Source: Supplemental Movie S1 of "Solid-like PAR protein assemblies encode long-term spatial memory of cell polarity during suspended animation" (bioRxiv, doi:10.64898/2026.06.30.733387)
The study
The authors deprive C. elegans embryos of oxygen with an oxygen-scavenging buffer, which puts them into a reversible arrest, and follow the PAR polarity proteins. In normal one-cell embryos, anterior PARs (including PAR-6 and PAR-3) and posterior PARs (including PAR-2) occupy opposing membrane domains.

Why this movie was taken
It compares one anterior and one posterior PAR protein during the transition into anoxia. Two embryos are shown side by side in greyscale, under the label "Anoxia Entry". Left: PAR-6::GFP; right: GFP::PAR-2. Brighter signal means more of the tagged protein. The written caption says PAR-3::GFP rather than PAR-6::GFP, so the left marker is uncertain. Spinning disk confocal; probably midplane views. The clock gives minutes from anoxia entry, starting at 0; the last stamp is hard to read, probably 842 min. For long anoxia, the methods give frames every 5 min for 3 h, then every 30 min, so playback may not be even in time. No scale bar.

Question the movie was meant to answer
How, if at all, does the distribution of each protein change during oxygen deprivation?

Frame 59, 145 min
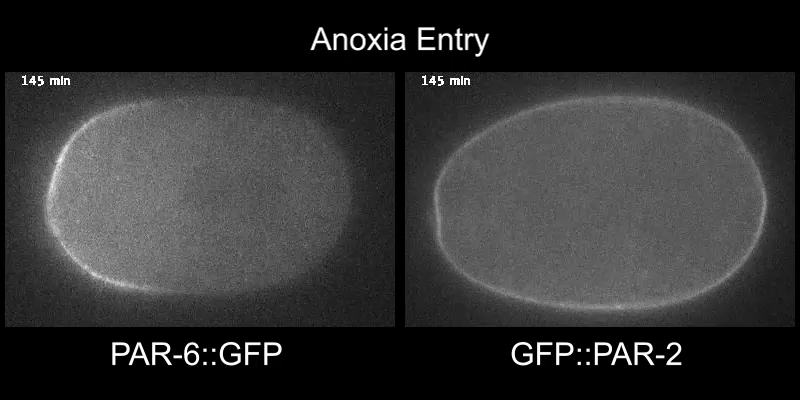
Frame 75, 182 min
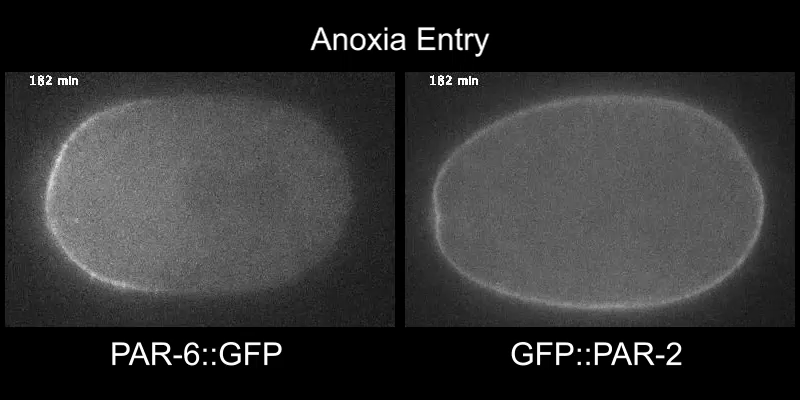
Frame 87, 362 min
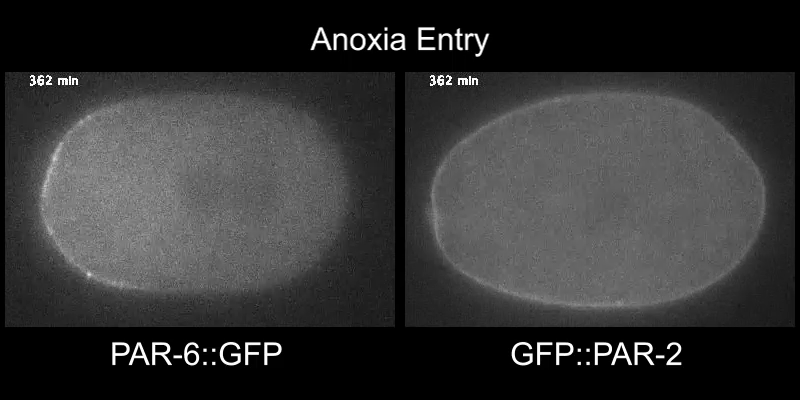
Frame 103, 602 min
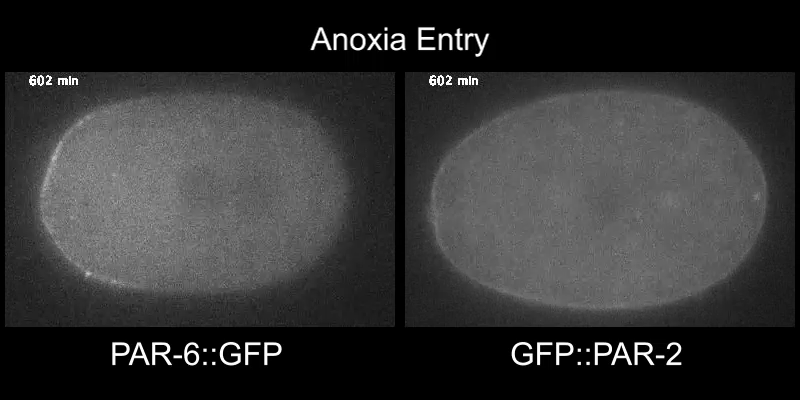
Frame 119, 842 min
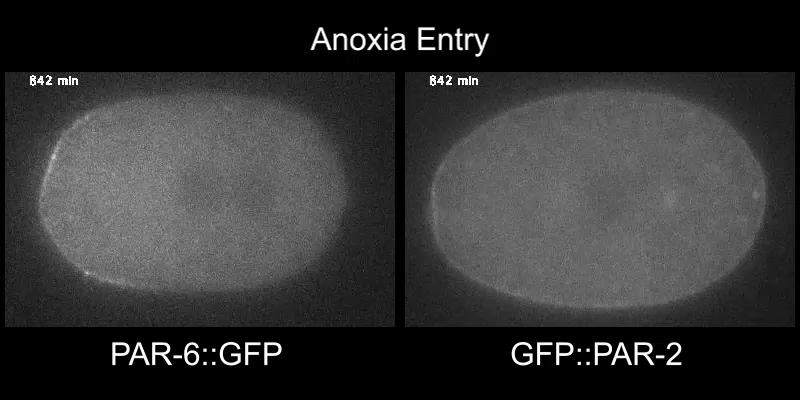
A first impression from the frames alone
Two hazy PAR-2 patches form late on either side of the probable nucleus or spindle. Seen: from about 390 min a diffuse patch appears posterior to the dim central area and becomes more distinct up to 842 min. A fainter partner lies anterior to it. Both keep their positions. Inference: the arrangement fits centrosome regions, with PAR-2 released from the membrane collecting on centrosome material or remaining microtubules. Established: other work reports that PAR-2 can bind microtubules and that anoxia progressively removes astral microtubules, so late accumulation is unexpected if asters are the scaffold. Condensates or fading membrane haze that unmasks an older structure are alternatives. The stronger posterior patch may be a real asymmetry or only a focus effect.

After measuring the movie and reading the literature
PAR-2 gathers at two centrosome-like spots late
In one worm embryo kept without oxygen, the polarity protein PAR-2 leaves the cell membrane over several hours and slowly builds up at two fixed spots either side of the dim centre, where centrosomes might lie, but a second embryo pictured at a similar time does not clearly show this.

The tests that would settle the explanation cannot be run on these files: there is no centrosome, PAR-1, microtubule or membrane marker alongside PAR-2, no z-stack, and no free-GFP or untagged control. Repetition is also poor. Past 6 h of anoxia, the pair is seen in 1 of 2 PAR-2 embryos viewed: this movie, but not clearly the Fig 1F embryo at 853 min.

What is seen, in one embryo: PAR-2 first spreads round the membrane and then, between about 3 and 8 h, leaves it. As it leaves, two patches form on the long axis either side of a dim centre. The posterior one goes from background (0.5±0.7 grey levels) to 12.4 at 842 min (z 8.3) and does not move. The anterior one is broader and less certain: it falls below z 2 in several late frames, and small posterior puncta outrank it with a finer filter. The aPAR embryo has no pair.

The rim collapses while cytoplasm brightens by about ten grey levels and the dim centre stays constant. Both patches go on growing after cytoplasm is flat. Fading haze cannot explain this. Focus change is less likely but open: texture stabilises at the same time and two outline measures disagree.

What is inferred: these are centrosome regions taking up released PAR-2. PAR-1 shows a similar pair in anoxia in another embryo, PAR-1 is known at centrosomes, and PAR-2 is known at the centrosomal microtubule halo in normal zygotes. Since microtubules are progressively lost in anoxia, centrosome material or PAR-1 is the likelier scaffold. Near-centrosome endosomes are a serious alternative, as forced-dimer PAR-2 collects there.

Against it: the interior PAR-2 patch in Fig 1J is single, appears at 2 h with the membrane still bright, and is absent from the other Fig 1J embryo; Movie S5 (0 of 2 embryos, about 4 h) and Fig 5A at 4 h show none; Fig 4A shows interior spots for a PAR-3 variant, so spots are not specific to PAR-2.

The passages found in the paper do not describe the build-up, but Figs 3, 6 and S4 were not opened. I judge the observation real, its cause untested, and its interest modest: a known affinity of PAR-2 for centrosome regions probably seen in a new condition. The decisive test is PAR-2 with gamma-tubulin and PAR-1 in z-stacks past 6 h in several embryos, with par-1(RNAi), RAB-7 and free-GFP controls.

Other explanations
1) Focus change bringing an existing structure into plane, about 15%. For: dim centre, fine texture and patches become stable at about the same time (texture correlation about 0.3-0.4 across the transition, 0.5-0.65 after it); half-maximum outline area falls about 73,000 to 67,000 px, while steepest-gradient area rises about 59,000 to 61,000 px, so outline tests disagree. Against: the centre stays constant while cytoplasm brightens, and growth is gradual over about 8 h. Not excluded.
2) Endosomes or other membranes near centrosomes, about 15%: forced-dimer PAR-2(GCN4) does this, with partial RAB-7 overlap; broad shape and extra posterior puncta fit. Untested here. (It overlaps with centrosome-region location.)
3) Autofluorescence or generic GFP trapping, about 8%: the neighbouring aPAR embryo lacks it, but the proper controls are absent.
4) Condensates unrelated to centrosomes, about 8%: posterior puncta fit; the paired placement fits less well.
5) Unmasking by fading rim haze, under 5%: smooth haze cannot hide local contrast, and raw posterior patch signal rises from 91 to 114.
6) Noise, drift, codec or display artefact, under 5% for the posterior patch, somewhat higher for the anterior.

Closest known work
Nearest: PMC3785961 (opened), a review stating that PAR-2 binds microtubules, sits transiently in the microtubule-rich halo round the centrosome before symmetry breaking, and that a RING mutant localises to the centrosome. Same: PAR-2 near centrosomes. What is left as new: a slow build-up after hours of anoxia as membrane PAR-2 is lost, in one embryo and without a centrosome marker.
PMC11294563 (opened): PAR-2(GCN4) near centrosomes with partial RAB-7 overlap; engineered dimer, normoxia.
PMC6451319 (opened): PAR-1::GFP on centrosomes; other protein, normoxia.
PMC1343549 (opened): spindle and astral microtubules progressively lost in anoxia; mostly 2- to 50-cell embryos, no PAR proteins.
PMC3208083 (Motegi 2011): could not be opened. PMC4154684 and PMC13380966: openings only.

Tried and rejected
Duplicate frames: found, handled. Noise: random-position z scores support the posterior patch strongly and the anterior moderately. Same detector in the aPAR embryo: no pair. Rim haze: rejected from raw values. Focus: mixed evidence, left open. Earlier presence: no pair in frames 9-75; frame 1 has blobs at x586 and x644 (3.9, 4.5 robust SD), away from the late positions and with a third unrelated blob nearly as strong (3.6); frame 3 has only the posterior one (4.3), so this is a lead only. S5: no pair, too short. Microtubule-only scaffold: disfavoured by published depolymerisation, not tested. Posterior-over-anterior asymmetry: not accepted, as a focal offset could give the wider, weaker anterior patch.

